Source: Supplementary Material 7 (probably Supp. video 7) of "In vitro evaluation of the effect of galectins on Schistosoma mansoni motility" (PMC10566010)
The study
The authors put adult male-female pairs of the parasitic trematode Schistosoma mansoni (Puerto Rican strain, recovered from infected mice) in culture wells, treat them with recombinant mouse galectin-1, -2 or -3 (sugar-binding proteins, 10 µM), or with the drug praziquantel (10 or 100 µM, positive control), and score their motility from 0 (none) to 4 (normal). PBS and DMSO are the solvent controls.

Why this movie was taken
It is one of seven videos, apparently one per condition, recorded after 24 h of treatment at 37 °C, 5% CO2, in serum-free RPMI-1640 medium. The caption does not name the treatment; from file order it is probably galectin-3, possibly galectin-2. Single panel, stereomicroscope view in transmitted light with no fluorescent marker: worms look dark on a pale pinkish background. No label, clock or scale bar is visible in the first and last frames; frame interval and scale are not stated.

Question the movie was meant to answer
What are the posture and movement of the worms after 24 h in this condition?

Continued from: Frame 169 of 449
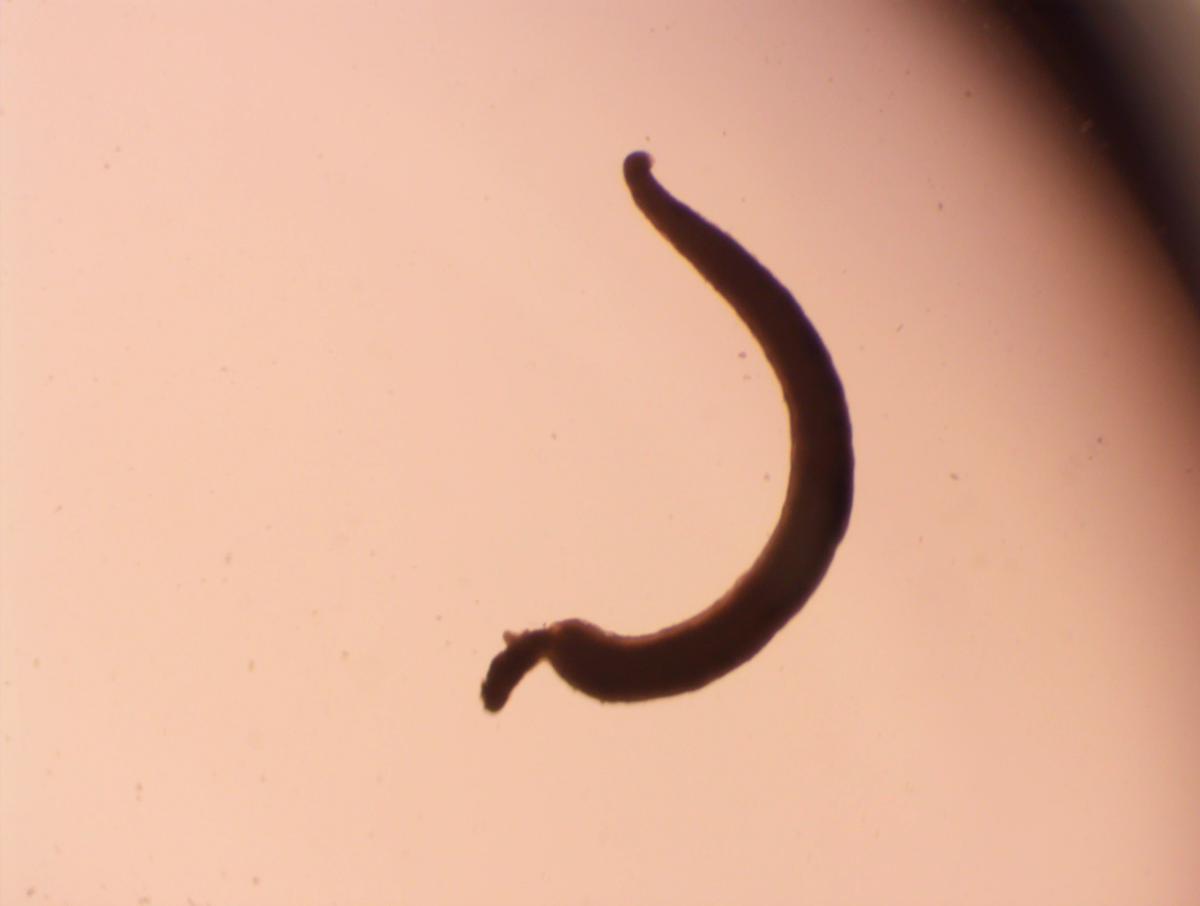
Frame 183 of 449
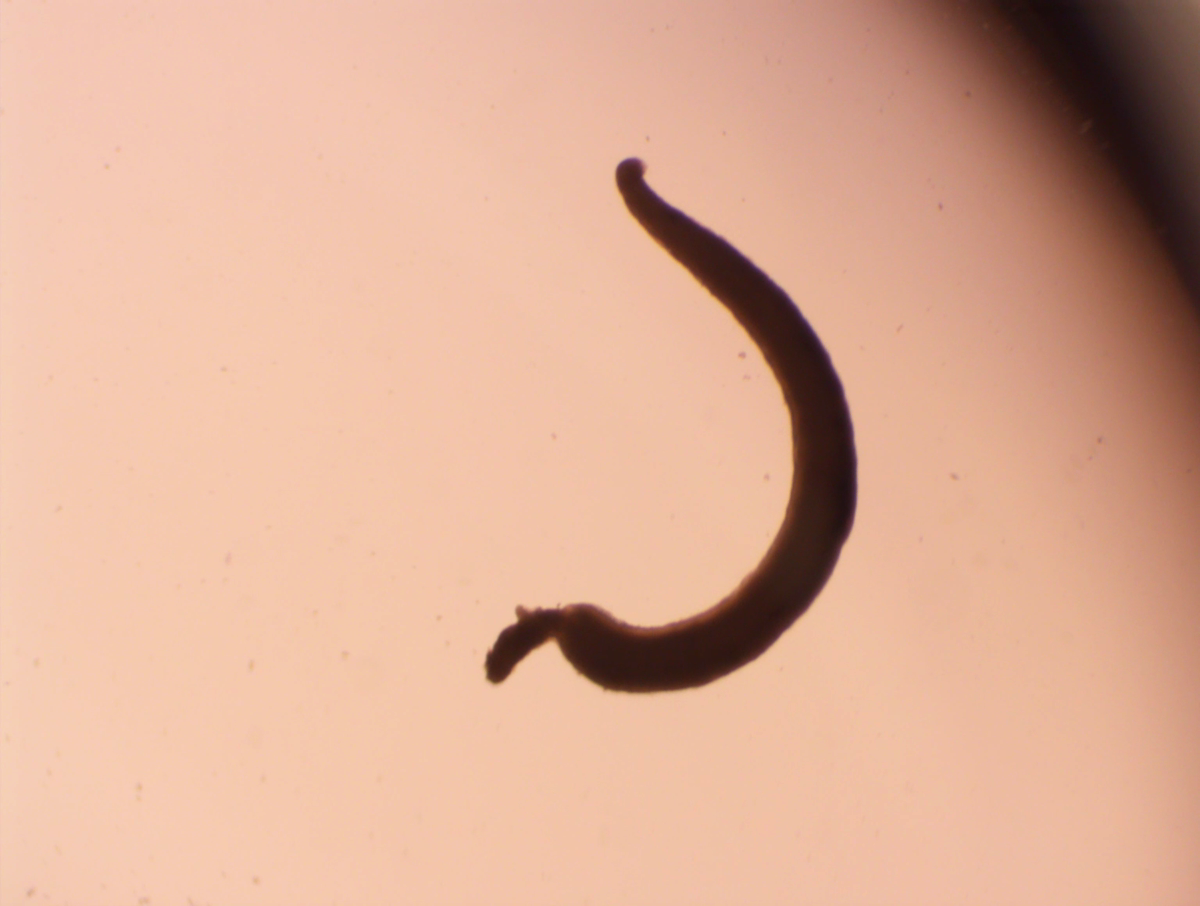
The worm's second curling stroke is now well under way, with bending spread through the front half of the trunk. The gap between its ends narrows by about 7%, in small steps and somewhat faster than when the stroke began, while nearby specks stay still. The mid-trunk edges outward as both ends come inward, so this is mainly a change in bend, not drift.

The forebody tip travels more than twice as far as the tail tip, mostly carried by the front trunk and with a slight inward turn of its own. The hind trunk keeps its curve, so the tail is carried too. Inner-side longitudinal muscle is probably shortening again in the front half. If the open C was a passive rest shape, leaving it requires muscle force; if outer-side muscle was holding it open, relaxation could also produce this closing. Either way, the renewed bend favours a pause between muscle-driven strokes over a permanent stop. Trunk thickness is unchanged, and the worm neither grips nor crawls.

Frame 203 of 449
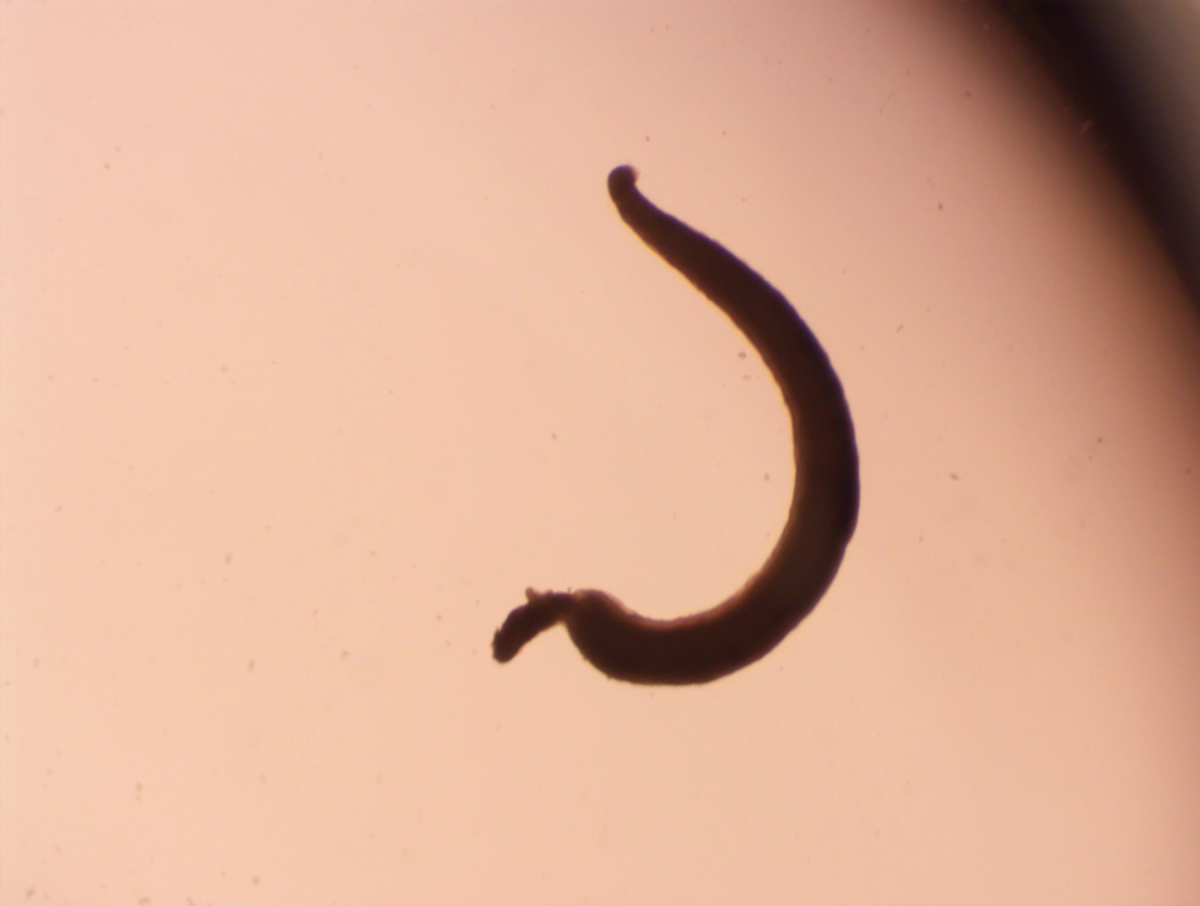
The worm continues its second curling stroke, more slowly and in steps. The gap between tail and forebody narrows by about 6% over somewhat more frames than the last 7% took, because the front end nearly stalls soon after the interval begins and again close to its end. The mid-trunk edges slightly outward while nearby specks stay still, which marks a change in bend.

The forebody tip travels about twice as far as the tail tip. The bending lies between about a fifth and a half of the way back, so the front trunk carries the forebody, which keeps its angle on it, and the hind trunk is carried inward with its curve unchanged. Inner-side longitudinal muscle is probably shortening gently in this front-half region, though fading outer-side tone could contribute. Closing in steps, without a twitch or travelling constriction, fits tone that is renewed rather than a single steady contraction, and the probable ventral sucker still does not grip.

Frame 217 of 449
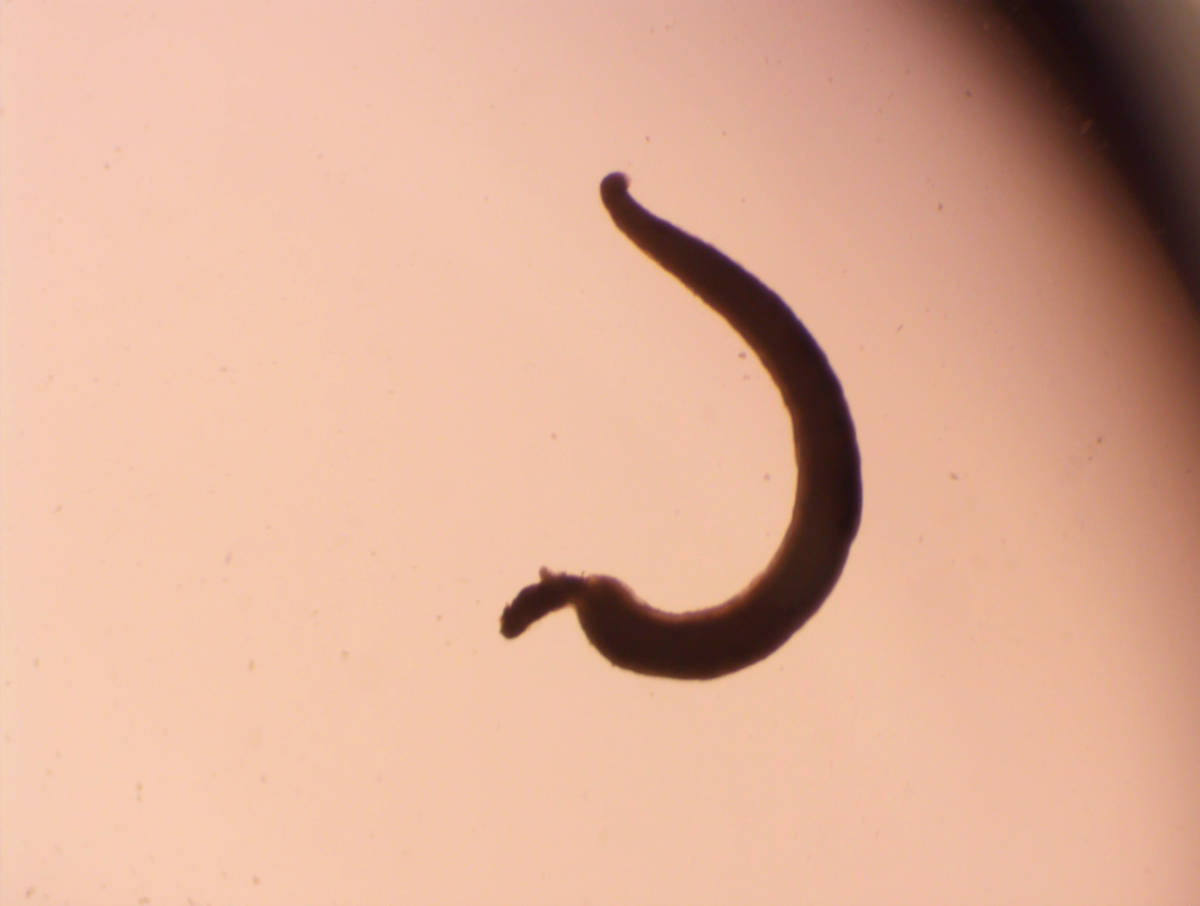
The worm keeps curling, and its second stroke has quickened again. The gap between tail and forebody narrows by about 7%, in fewer frames than the last 6% took, and at a fairly even pace. That is close to the rate before frame 183, so the slowdown at frame 203 was a lull, as also happened during uncurling.

The forebody tip travels roughly two and a half times as far as the tail tip. The front trunk carries this swing, bending between about a quarter and 45% of the way back, and the hind trunk holds its curve. Stepped renewal of bending fits changing neural drive to inner-side longitudinal muscle better than a single fading recoil, though uneven frame timing could mimic it. The front-half bias may reflect stronger drive nearer the cerebral ganglia, which in schistosomes lie between the oral and ventral suckers (PMC6078403), or simply less resistance there.

The stroke has now undone about 60% of the earlier opening, evidence for repeated, gentle bending rather than paralysis.

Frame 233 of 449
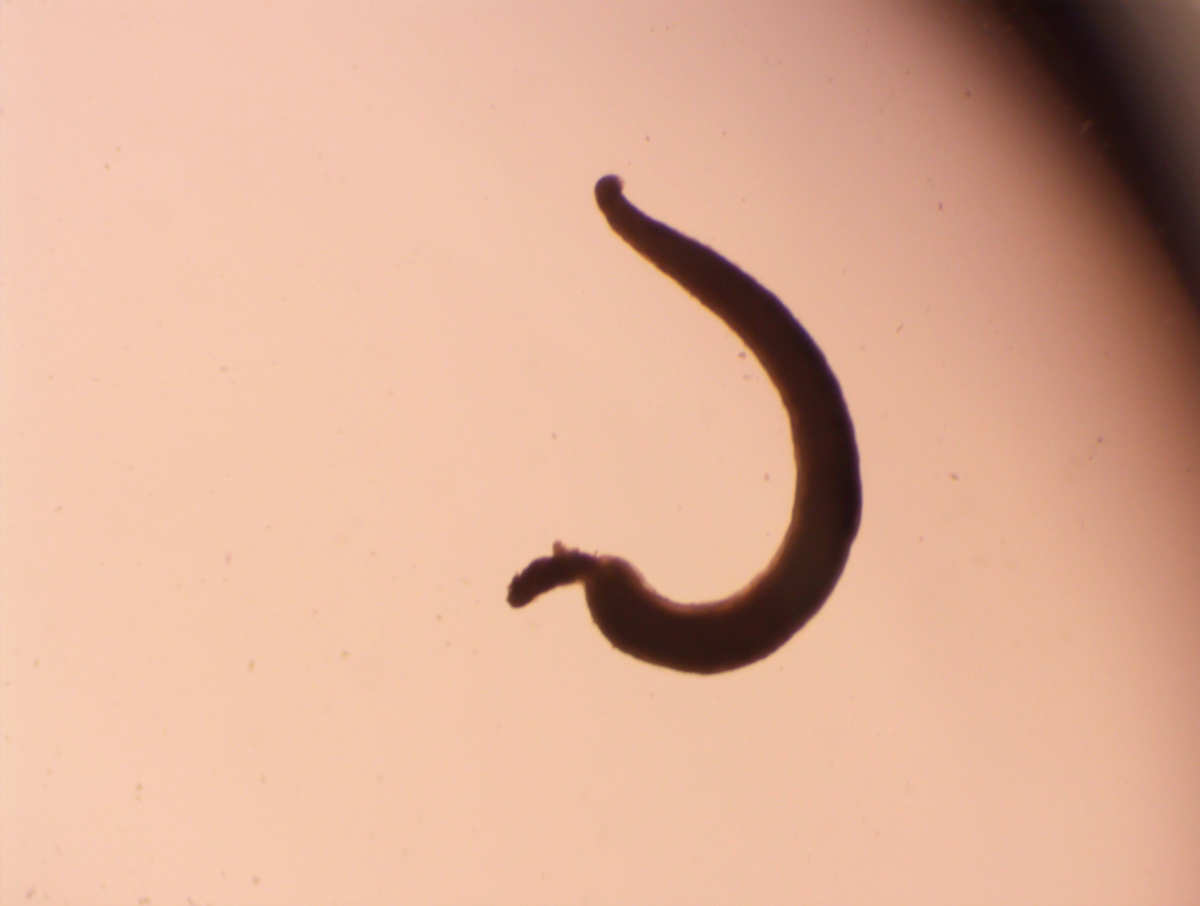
The worm is still curling, and the front trunk now does almost all of the work. The gap between forebody and tail narrows by a further 8% or so, evenly and at about the rate of the last step, with no lull this time. The forebody tip travels more than four times as far as the tail tip, the strongest front bias of this stroke, while the mid-trunk barely moves.

The front trunk's inner curve deepens most about a third of the way back, and this carries the forebody inward with its own angle on the trunk unchanged. Inner-side longitudinal muscle is probably shortening mainly in this region; fading outer-side tone could help. Because bending has moved nearer the head, less of the body swings on its hind side, which by itself would make the tail move less.

The worm has now regained its starting curl, so it has made almost one full, slow open-and-close cycle. Returning there fits repeated muscle control better than passive settling. The probable ventral sucker shows no grip and the worm does not travel.

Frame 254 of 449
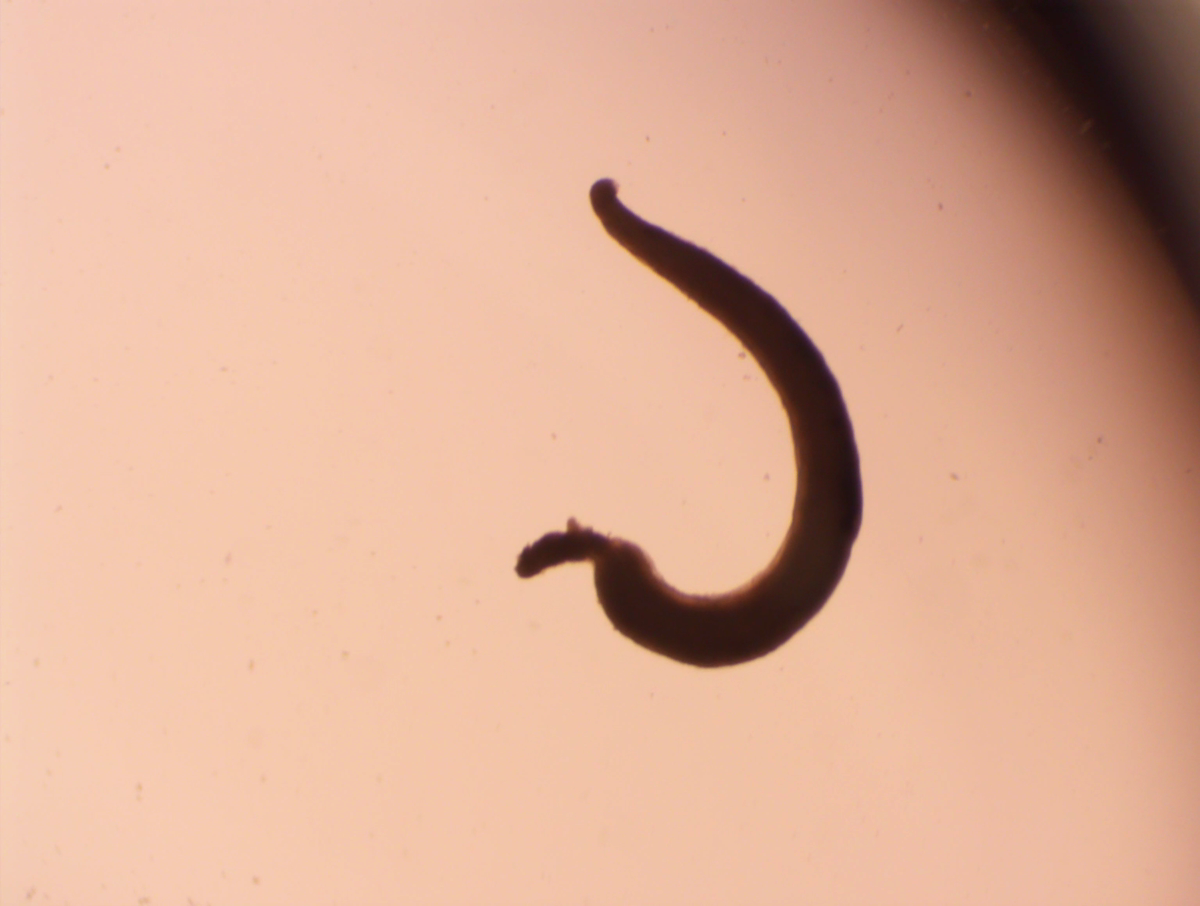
The worm keeps curling, past its starting posture and back to about the tightness it reached just before its first uncurling. The gap between forebody and tail narrows by another 9%, over more frames than the last step. The forebody moves inward early, nearly stalls mid-interval, then resumes toward the end, another lull of the kind seen in earlier strokes.

Curling beyond the starting shape weakens the idea that the worm is merely settling back to rest. It favours sustained or renewed shortening of inner-side longitudinal muscle, although small tilts keep this tentative.

The forebody tip travels more than four times as far as the tail tip, while the mid-trunk barely moves, so the front bias persists. The front trunk's inner curve deepens again, about a third of the way back, and carries the swing; the forebody keeps its angle on it. The probable ventral sucker shows no grip, and trunk thickness is unchanged. The bending remains slow and local, without locomotion.

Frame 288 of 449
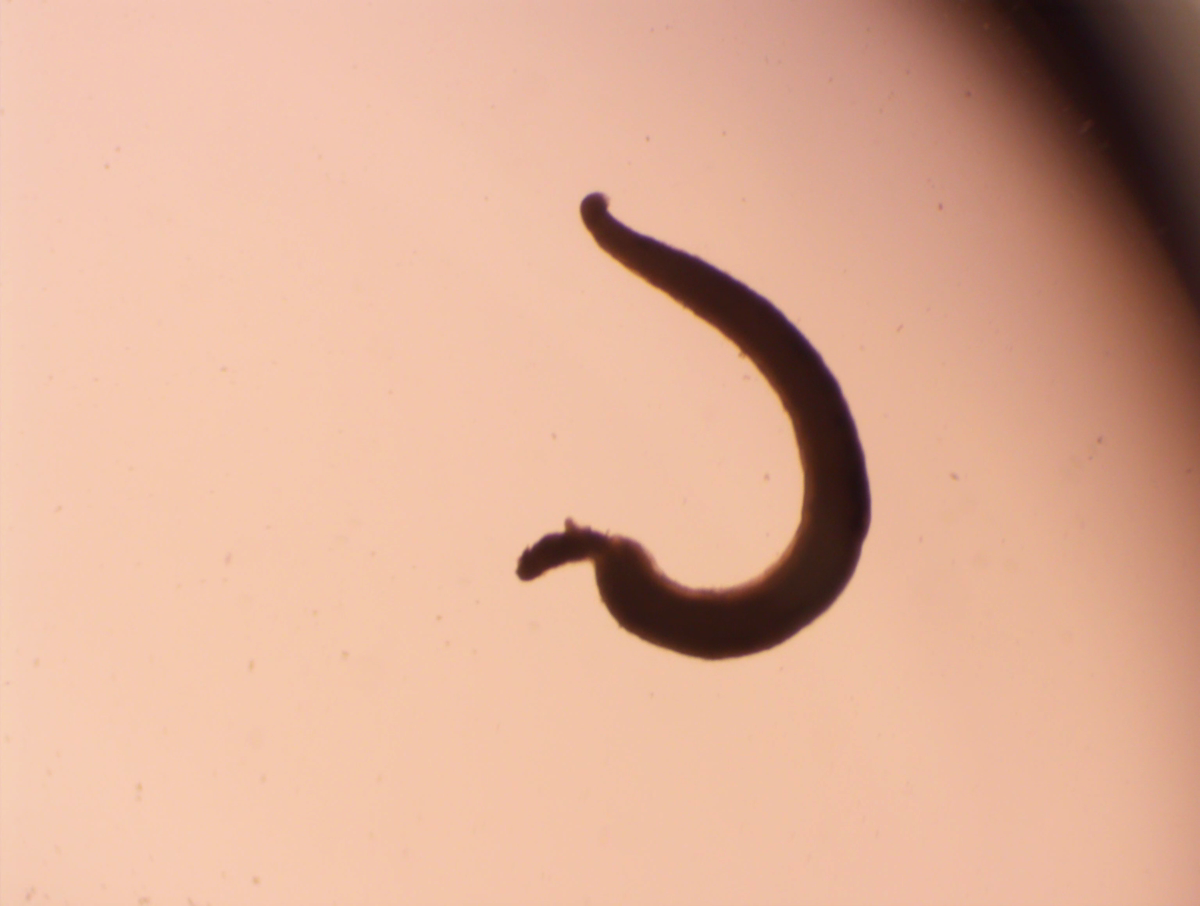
The worm's bend now travels backward along the trunk. The front trunk, which led the curling, reverses and straightens by about 7°, while the region just ahead of mid-body bends about 7° further. These opposite changes nearly cancel at the forebody, which stays almost in place, and they swing the hind body inward, so the tail tip travels about five times as far. The gap between the ends narrows by only about 4%, over more frames than the last 9% took.

The mid-trunk moves outward while nearby specks stay put. Because neighbouring regions bend in opposite senses, neither drift nor passive settling of the whole body easily explains the change, although slight rolling could contribute. Inner-side longitudinal muscle is probably releasing in front as it shortens farther back, a slow wave of bending toward the tail like the smaller backward shift at the start.

The hind trunk itself keeps its curve, so the tail's movement does not show that muscle there is contracting. Trunk thickness is unchanged, and the probable ventral sucker shows no grip.

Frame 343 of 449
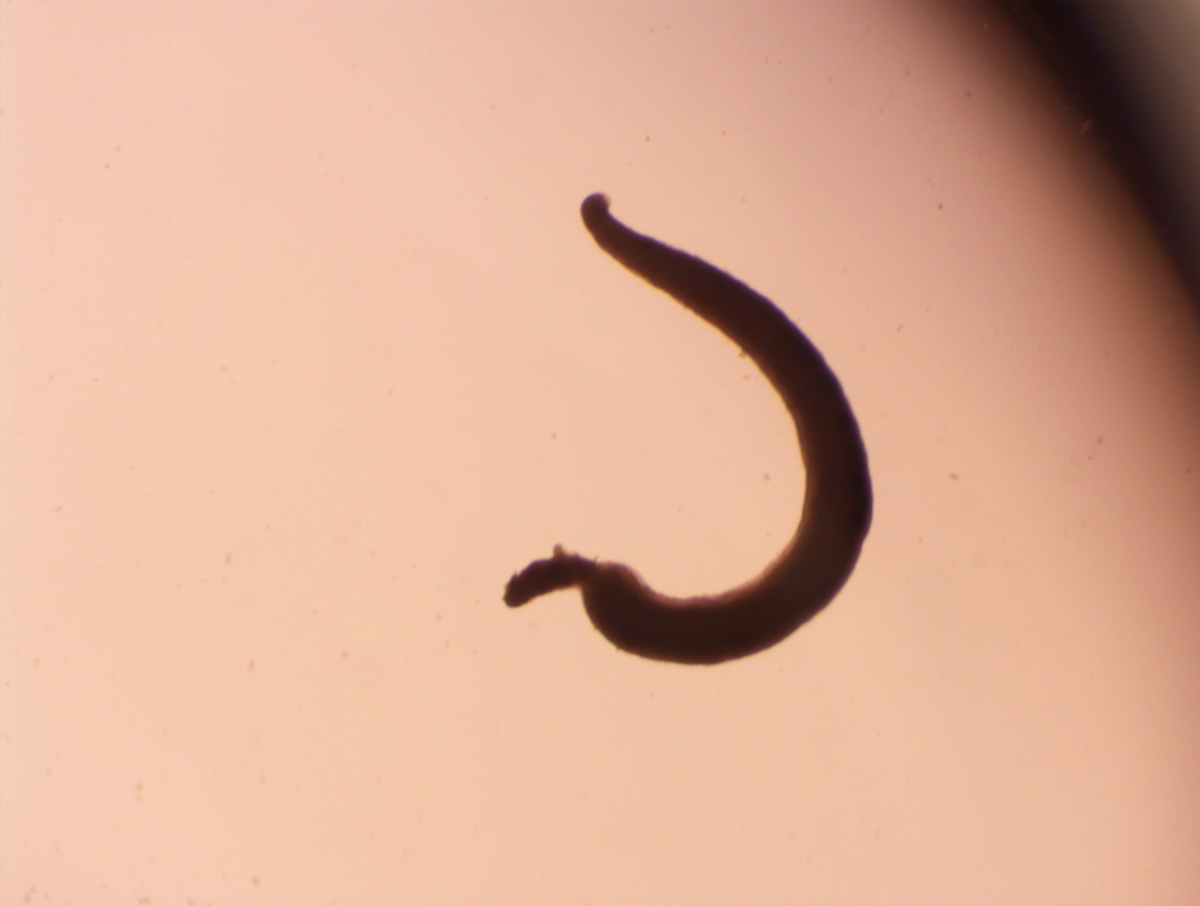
The worm completes a slow wave of bending, holds its tightest C so far, and starts a second uncurling stroke. The front trunk keeps straightening while the bend deepens near mid-body, carrying the tail inward and closing the gap by another 3%. From about frame 299 the gap then stays nearly constant for some thirty frames. Within that hold the tail starts back outward just as the forebody nods about ten degrees inward, so a level gap hides continuing movement.

In about the last quarter of the interval both ends move outward. The gap widens by about 11% from its smallest value, leaving it about 7% wider than at frame 288. The forebody tip swings about twice as far as the tail, carried by the trunk. The mid-trunk first bulges outward, then moves back, while nearby specks stay put, so this is a real change in bend.

Inner-side longitudinal muscle had already been releasing in front, and the release has now probably reached mid-body, helped by elastic recoil or outer-side contraction. The opening gathers speed, which fits progressive release or active pulling better than sudden recoil. A second reversal and a separate forebody nod strengthen the case for neuromuscular control, though the worm still neither grips nor crawls.

